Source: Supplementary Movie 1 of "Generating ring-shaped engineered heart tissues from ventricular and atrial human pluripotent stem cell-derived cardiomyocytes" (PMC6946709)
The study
The authors direct human embryonic stem cells (HES3-NKX2-5 egfp/w reporter line) towards ventricular or atrial cardiomyocytes, embed the cells in collagen to make ring-shaped tissues, and compare the electrical, mechanical and drug responses of the two types.

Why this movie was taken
It is part of the first description of the differentiated cells, before tissues are made. It shows embryoid bodies (EBs, cell aggregates grown in suspension) at day 20 of differentiation, from the atrial and the ventricular protocols. The protocols differ in BMP4 and activin A doses on day 1, and in retinoic acid, added on day 3 for atrial cells only. The images look like plain transmitted light with an orange tint; no fluorescent marker is visible. The first and last frames show different fields, so the two types are probably shown one after the other; these frames carry no label, and which type comes first is not known. Frame interval, playback speed and scale are not given; many frames are duplicates.

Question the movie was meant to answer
Do EBs from the two protocols move, and if so, how do their movements compare in rate and strength?

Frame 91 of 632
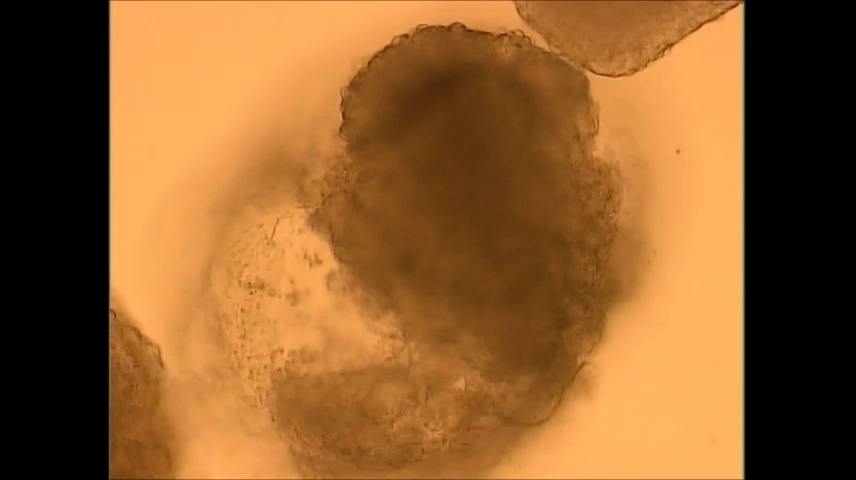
This embryoid body is a free-floating aggregate of human stem cell derivatives at day 20, and the title shown before this field names it: a spontaneously contracting atrial EB, so made with retinoic acid. It should hold many cardiomyocytes, probably with some non-muscle cells among them. In such cells generally, immature membranes with little stabilising inward-rectifier potassium current leave even atrial-like and ventricular-like types spontaneously active (PMC10751953). The action potential spreads through gap junctions, calcium enters through L-type channels and triggers release from the sarcoplasmic reticulum, and sarcomeres shorten, so a coupled aggregate can twitch as one without nerves. In other work, retinoic acid-treated EBs beat faster than controls (PMC4403042), and atrial-like engineered tissues contract faster but with less force (PMC6294072). The movie asks whether such differences appear as rate and strength of movement.

The tissue is unevenly built: a thick, light-blocking cell mass, bordered by rounded surface cells, joins a thinner band around a translucent region, probably a fluid-filled cyst or thin-walled cavity. Parts of two other aggregates lie nearby. Any contraction would probably start in the compact mass, with the thin wall pulled along passively. The well-defined cell borders suggest intact tissue, but a single frame cannot show whether it is contracted, relaxed or quiescent.

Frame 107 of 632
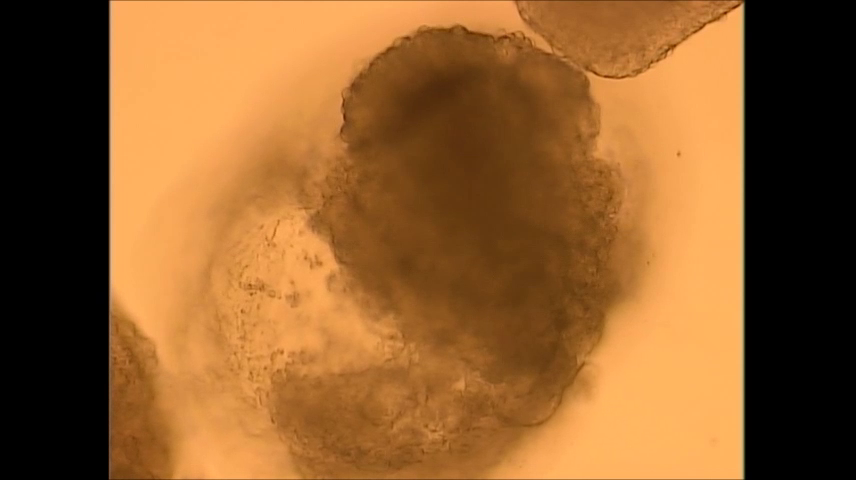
The smaller aggregate beside the cystic side probably twitched, while the central embryoid body stayed nearly still. The neighbour's exposed edge is sharp and in place until about frame 99, pulls back and blurs at 101–103, and by now has partly returned and sharpened. The blur suggests its surface also tilted or moved out of the focal plane, as expected if shortening sarcomeres deform a rounded, loosely resting mass. The return would then be relaxation, as calcium is pumped back into the sarcoplasmic reticulum and out of the cells and the stretched tissue recoils.

The central body shifts only slightly, about as much as a floating speck, so most of this is drift or a push through the medium rather than contraction; it is either between beats or quiescent. A focus change would have blurred it too. Separate aggregates share no gap junctions, so each should follow its own pacemaker cells. Passive rocking of the neighbour remains possible, and one displacement gives no rate.

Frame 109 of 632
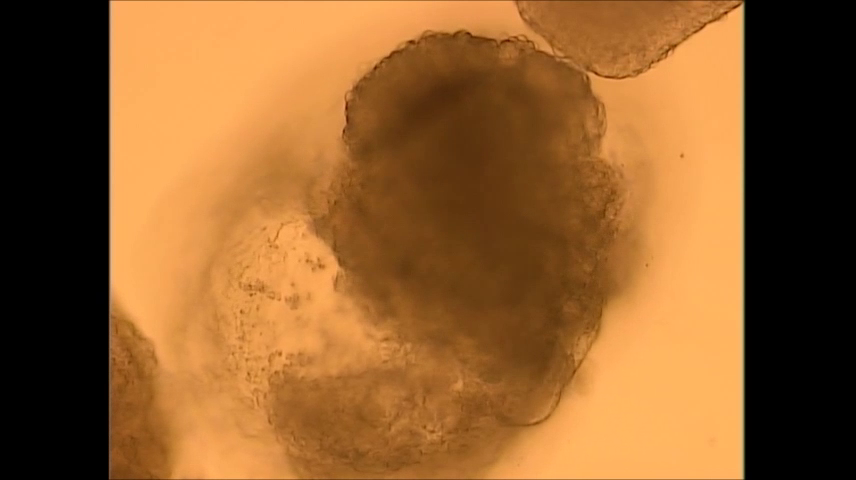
The central embryoid body now contracts, so it was between beats rather than quiescent. Its far pole moves inward while the end beside the thin band largely holds its place, shortening the compact mass by about 2% of its length. It also bends: both flanks near the far pole shift one way and the lower flanks the other, with only slight widening. At the lower flank, the notch in the outer layer smooths into a taut curve and a translucent strip opens beside the dark mass, probably because shortening muscle beneath pulls on a thin, non-contractile covering.

The change is abrupt, beginning near frame 107 and nearly complete at 109, which fits a calcium transient triggered almost together across many coupled cardiomyocytes. Opposite movements within one body, with the aggregate at its far pole almost still, argue against stage movement or drift; the nearby speck moves nearly as far as the flank beside it, perhaps carried by displaced medium. The smaller neighbour did not move with this beat, consistent with separate pacemakers. Some tilting may add to the shape change, and one beat cannot give a rate.

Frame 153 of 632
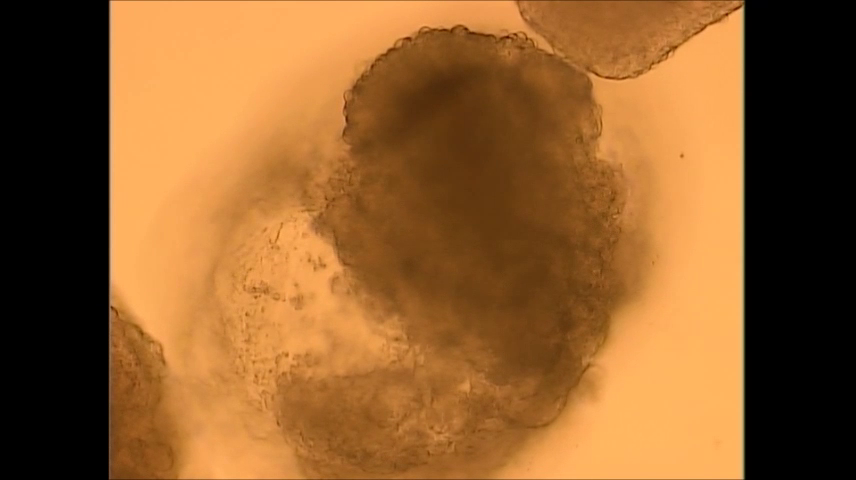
The embryoid body has relaxed and then rests in diastole. By the first view after the beat, its far pole has moved back out, the notch in the lower flank has reappeared and the translucent strip has closed; most recovery is done by about frame 117, with a slow creep after it. Recoil to the earlier shape confirms a reversible contraction rather than drift. Underneath, calcium is probably cleared by SERCA and sodium-calcium exchange, crossbridges detach, and the stretched covering and matrix recoil. The thin band and cyst wall shift slightly too, so they move mechanically with the compact mass, though this does not show whether they contain muscle.

The aggregate lying against the far pole makes a weak twitch of its own at about frames 127–133, its interior and rim shifting and returning while the central body is at rest. The smaller neighbour beside the cyst completes its return, its edge sharper and farther out; a slight inward shift near 141–145 is too small to call a twitch.

The central body does not beat again through frame 153, consistent with a long pause while its pacemaker cells drift back to threshold.

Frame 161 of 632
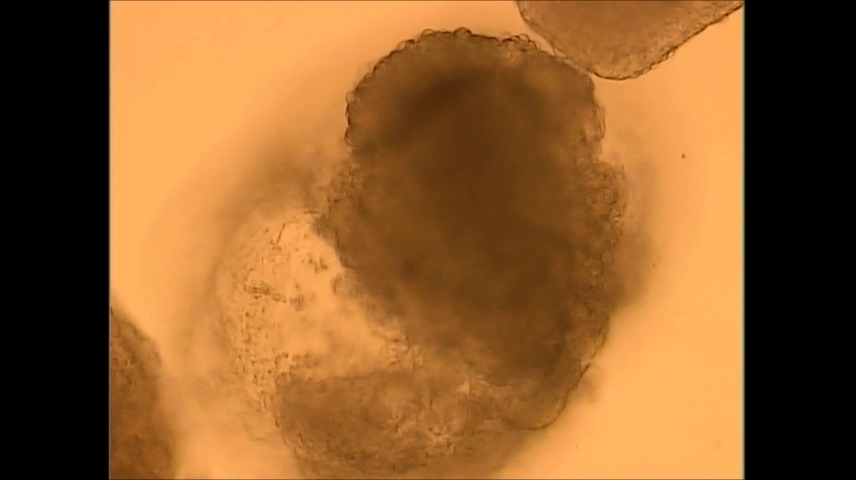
The central embryoid body fires a second beat, so it is beating repeatedly. By frame 156 its far pole has pulled inward, the flank notch has been drawn taut and the translucent strip has reopened, the same deformation as before; by frame 161 most of this has reversed. Such repeatability suggests the same coupled muscle shortens each time. The two contractions are about 47 frames apart.

The smaller neighbour holds still through the rise of that beat, then its edge begins to retract and blur at 161 as the central body relaxes. Last time it moved before the central beat; now it follows. The reversed order supports separate pacemakers and makes passive rocking by the central body unlikely.

The central body and nearby speck again shift slightly with the neighbour's movement. What I called drift may therefore be a nudge through the medium, although incomplete relaxation could contribute.

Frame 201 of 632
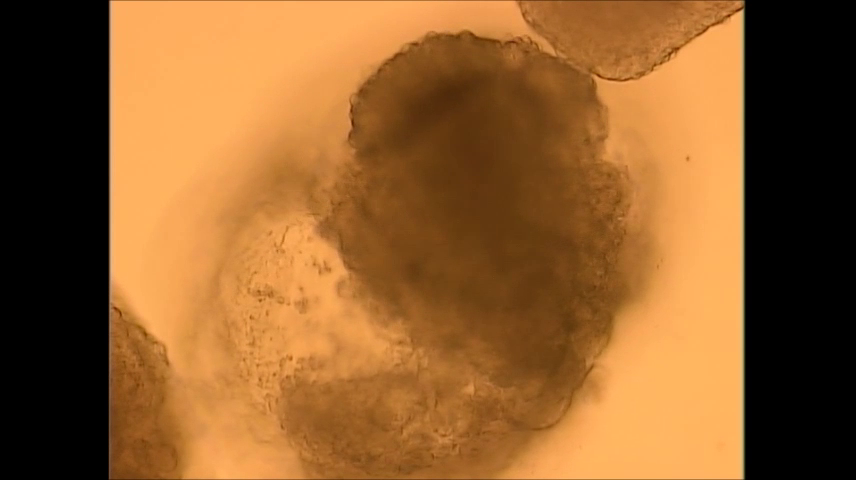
The smaller neighbour finishes its twitch and relaxes, while the central embryoid body rests in diastole until a new beat begins at the end. The neighbour's edge is most retracted near frame 163, moves back out from 165–167, dips slightly near 171, and has sharpened by about 175–181, then holds. This slowing return suits calcium falling and crossbridges detaching, with elastic recoil of cells and matrix finishing the job. Its two twitches began about 60 frames apart, longer than the central body's 47.

The aggregate against the far pole twitches weakly again at about frames 173–181, some 46 frames after its first twitch. It keeps nearly the same period as the central body but about 18 frames behind. Two cycles cannot separate matching pacemakers from coupling through contact.

The central body keeps its relaxed outline, with the flank notch present. It shifts slightly as a whole, together with the cyst and the speck and in the same direction as the neighbour's recoiling edge. That favours a push through the medium over the incomplete relaxation I suggested earlier.

By frame 201 the far pole is just starting to move inward, close to when a regular pacemaker should fire.

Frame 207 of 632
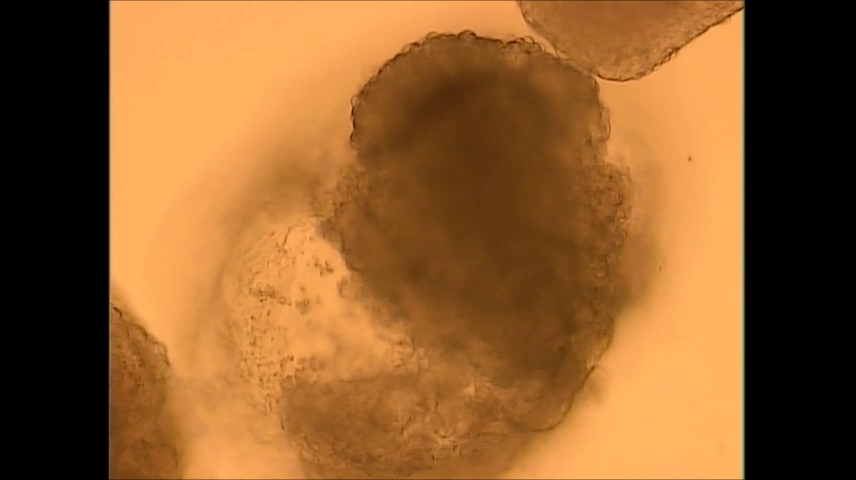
The central embryoid body completes its third beat at the time predicted, which strengthens the case for a regular pacemaker. It started at about frame 201; by 203 its far pole has moved inward, the flank notch has been drawn taut and the translucent strip has opened, as in both earlier beats. With beats near frames 109, 156 and 203, both intervals are about 47 frames, so the same cells probably lead each time, drifting to threshold at a steady rate.

Shortening still largely holds at frame 204–205, but by 207 the notch has returned and the strip has nearly closed. The contraction stays above half its full extent for only five or six frames, so mechanical activity fills a small part of the cycle, probably because calcium is cleared quickly, leaving a long diastole. A slight residual shift, shared by the nearby speck, suggests medium movement along with unfinished recoil.

The smaller neighbour stays still throughout, again consistent with its own pacemaker. Without a time scale, the regularity cannot be turned into beats per minute.

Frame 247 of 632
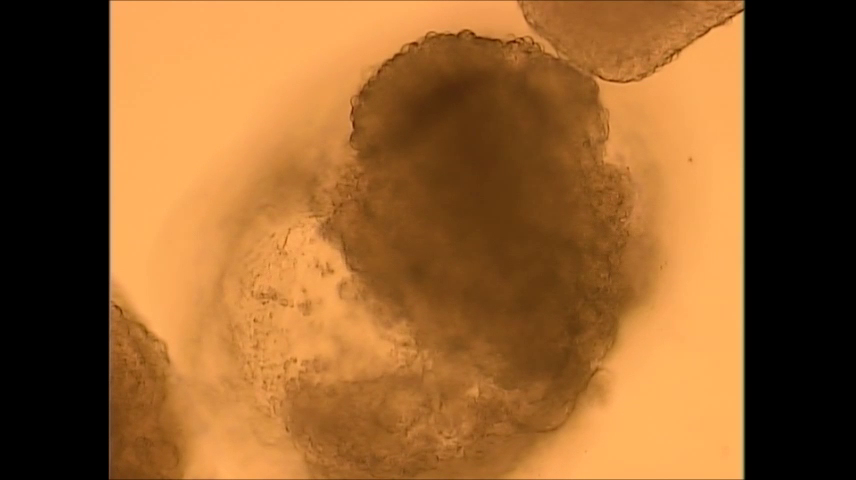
The smaller neighbour fires a third large twitch while the central embryoid body completes its recoil and rests in diastole. The neighbour's edge is in place at frame 214, begins to retract near 217–219, is drawn back and blurred by 221, partly back by 227 and largely sharp again by 234, so quick shortening is again followed by slower relaxation.

Its large twitches have so far come roughly 57–60 frames apart. It first twitched just before a central beat, then just after one, and now well into the central body's rest. That changing order is what separate pacemakers with different periods should produce, and it argues strongly against passive rocking. The difference may reflect pacemaker-cell number or maturity, so aggregates can differ within one field, which matters when comparing protocols.

The aggregate against the far pole twitches weakly for a third time at about frames 219–227, again some 46 frames after its last. It therefore shares the central body's period while trailing it, and this time it moves together with the smaller neighbour.

The cyst and speck shift slightly toward the smaller neighbour as it retracts, then return, supporting a push through the medium. The central flank notch is fully restored; its next beat is due near frame 250.

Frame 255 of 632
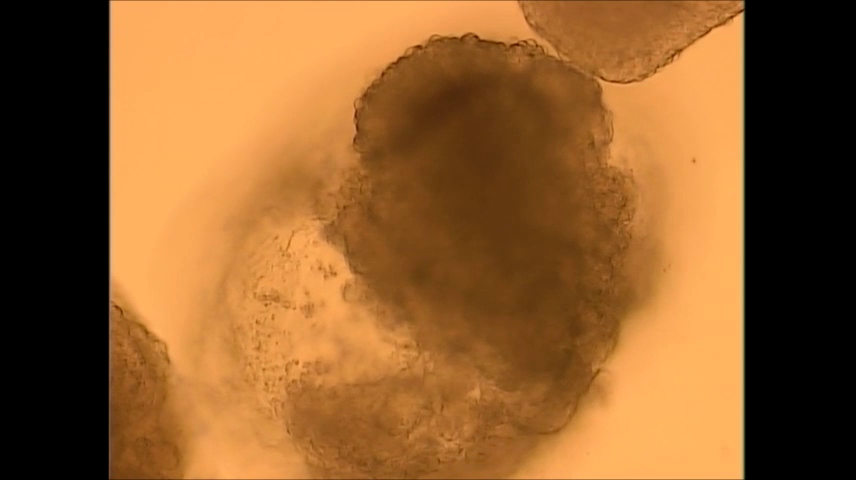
The central embryoid body fires a fourth beat on schedule and has largely relaxed. By frame 248–249 its far pole has moved inward and the lower flank has been drawn taut over an open translucent strip. Onset therefore comes about 47 frames after the third beat, so the leading pacemaker cells have kept nearly the same period for three cycles.

The contraction also reaches the neck joining the compact mass to the cyst, as it did in the earlier beats: its loose cells crowd and blur and are pulled as far as any part of the body, and a short fold in the cyst wall bends, then much of the neck's texture returns by 255. The wall is probably tugged passively, but muscle in the neck is possible.

Shortening persists at 251 and has more than half reversed by 255, another brief systole. The far pole remains slightly inward, suggesting unfinished recoil, while the small sideways shift is shared with the nearby speck and so probably reflects medium movement. The smaller neighbour stays still, again consistent with its own slower pacemaker.

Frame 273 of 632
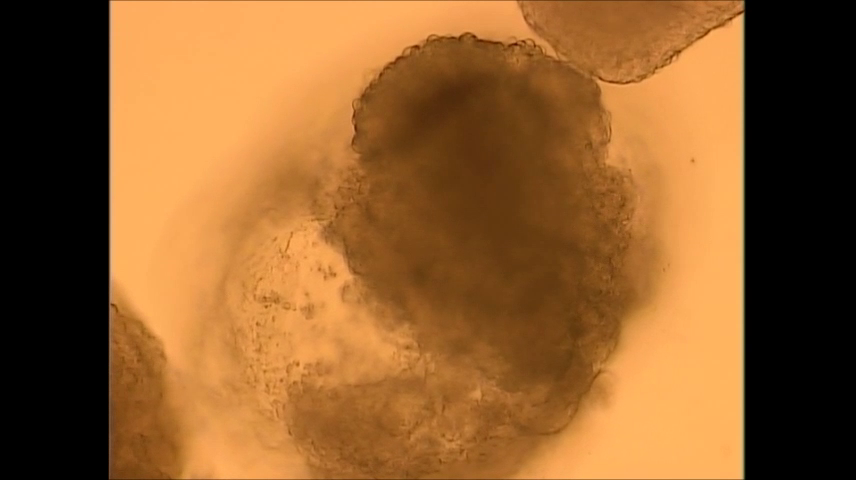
The smaller neighbour fires a fourth large twitch and is already relaxing, while the central embryoid body rests between beats. The neighbour's edge holds through frame 261, begins to retract and blur by about 265, is fully drawn back by 267–270, and has partly returned and sharpened at 273, as expected when calcium falls and crossbridges detach.

This twitch comes only about 47 frames after the third, against 57–60 for the two intervals before, so the neighbour's pacemaker is less regular than the central body's, perhaps because its leading cells are few or immature. It again follows the central beat by roughly 16 frames, much as last time; mechanical influence between the aggregates is possible but unproven.

The aggregate against the far pole shifts too, at about frames 263–271, close to its usual period of 46 frames and again nearly in step with the smaller neighbour. Even so, each tissue has contracted at moments when the others were still, which favours separate pacemakers.

The central flank notch stays relaxed, and the body settles slightly before the neighbour moves, probably finishing its own recoil. Its next beat is due near frame 295.

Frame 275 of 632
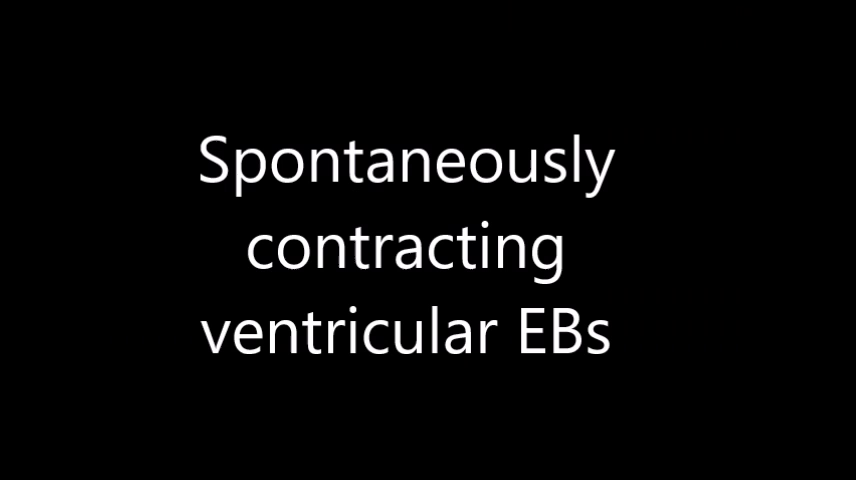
The atrial record stops here, before the smaller neighbour has fully relaxed and before the central body's beat due near frame 295. A title now announces spontaneously contracting ventricular EBs, matching the earlier title that named the atrial ones, so the two protocols are shown one after the other. "Spontaneously" says the beats arise from the cells' own pacemaking rather than external stimulation.

The central body therefore provides an atrial reference: four brief, whole-mass contractions about 47 frames apart, with long rests. The aggregate against its far pole moved weakly about every 46 frames, and the smaller neighbour at intervals of about 47–60. In other work, retinoic acid raises the regulators COUP-TFI and COUP-TFII, which control atrial potassium channel genes such as that for Kv1.5, and treated cells have shorter action potentials (PMC4403042). Ventricular aggregates might then beat less often, contract more strongly and hold longer. Comparing them requires equal playback speed and magnification, and aggregate size and muscle content could also alter visible movement.

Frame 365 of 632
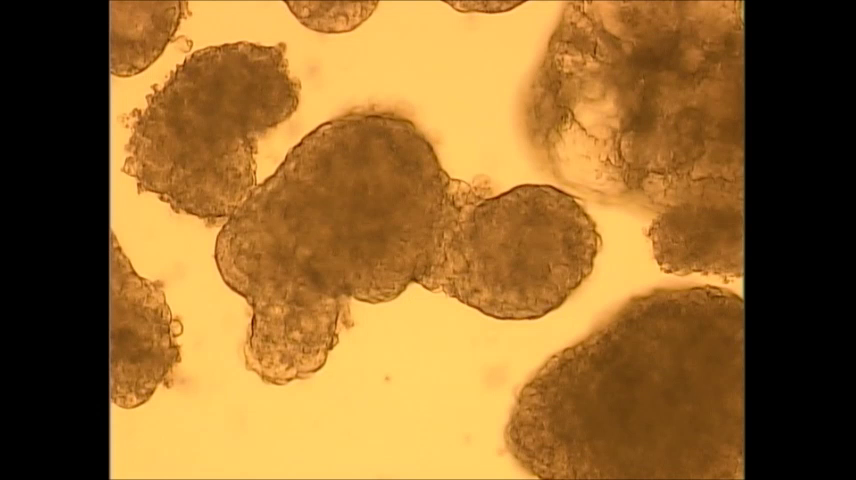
These aggregates are ventricular embryoid bodies, made without retinoic acid, since the title leads directly into this field. The central aggregate appears to be several bodies partly fused: a compact, light-blocking mass carries a paler lobe and meets a rounder body across a bridge of loose, rounded cells. Embryoid bodies commonly fuse in suspension when surface cells adhere. If the bridge contains cardiomyocytes joined by gap junctions, one pacemaker could drive both bodies in step; if its cells are non-muscle or poorly coupled, the two may beat independently or only tug on each other.

Nearby aggregates range from dense to partly translucent, probably cystic, and some have ragged surfaces with loosely attached cells. Muscle content probably varies too, so strength should not be judged from one body. This single view shows no contraction yet.

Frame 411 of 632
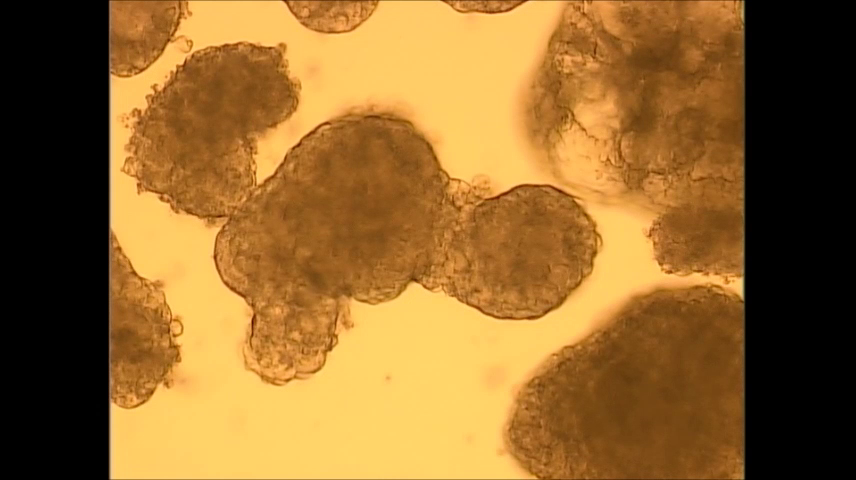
The ventricular aggregates stay mechanically quiet for most of this interval, and movement comes only at its end, starting in the large dense aggregate beside the round body. From frame 365 to 403 the outlines, the loose-celled bridge and the paler lobe all hold, as expected in diastole while pacemaker cells drift toward threshold. The dense aggregate shifts sideways from about 405–407, its flank and interior moving together. At 411 the connected cluster follows: the central mass's inner texture, the bridge and the paler lobe begin to move. This is probably the start of a contraction in each, deforming muscle beneath the surface layer. The nearby speck moves a little too, so displaced medium may explain part of it.

The dense aggregate leads by only about four frames. The two do not visibly touch, so either they fired close together by chance or one disturbed the other through the medium.

The round body barely moves, so it is not clear whether the bridge couples it to the central mass. The quiet spell is nearly as long as one interval of the central atrial body, but on its own it does not show a slower ventricular rate.

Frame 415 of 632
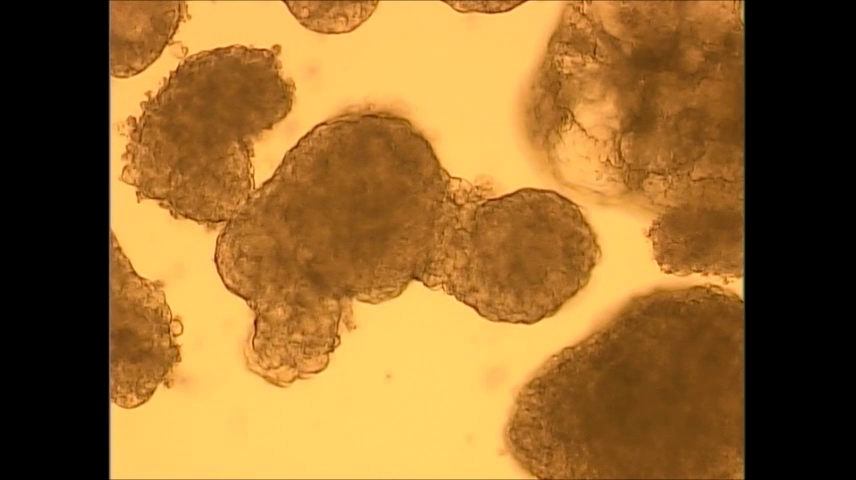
The ventricular aggregates move further, and a contraction is the likeliest cause. The ragged aggregate touching the central mass turns slightly about its contact: its free upper lobe draws inward while its lower border slides outward along its neighbour. The round body swings the same general way, its rim becoming a little more scalloped, and the neck of the paler lobe shifts sideways. The central mass's upper contour scarcely moves and the nearby speck drifts only slightly, in the opposite direction, so stage drift is unlikely, and a simple push through the medium is less convincing.

The round body and the ragged aggregate join in at about frame 413, after the central mass, bridge and lobe began at 411, so the bridge at least transmits force. Whether its cells also carry the action potential is open, and touching aggregates may simply pull on one another. The shift is small at 412 and still growing at 415, whereas the central atrial body went from rest to nearly full contraction in two to four frames. That may mean slower shortening, but passive swinging could also stretch it out. No clear relaxation is visible yet in this cluster.

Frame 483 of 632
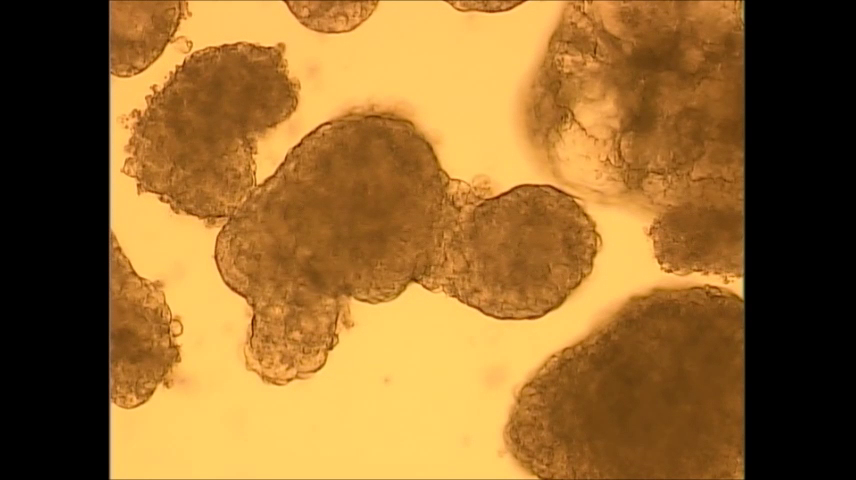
The connected ventricular cluster relaxes and then rests in diastole, completing the reversible movement that makes contraction the best reading of the previous shift. The deformation peaks near frames 417–419; by 426 the round body has begun to swing back and the ragged aggregate's free lobe to move outward as its lower border returns. Most of this is done by 438, with a slow creep after it. In the central mass the movement stays above half its peak for about ten frames, against five or six in the central atrial body. A longer action potential plateau, keeping L-type calcium entry going, could prolong ventricular contraction. However, the smaller atrial neighbour also took about ten frames, and passive swinging and viscous recoil stretch the return of the ragged and round bodies.

Other aggregates beat while this cluster rests. The cystic mass shifts from about 457, peaks near 461 and recovers by about 479; the dense aggregate and the small ragged one beside it follow at about 459–465 and recover more or less together. The cystic mass also nudges the round body beside it back to its resting place. The field therefore holds several rhythms, as separate pacemakers predict, although tissues at its edge may pull one another.

The cluster itself shows no new contraction through frame 483, more than 70 frames after its last began, compared with 47 in the central atrial body. Slower ventricular pacemaking gains support, provided both clips play at the same speed. Strength remains unresolved.

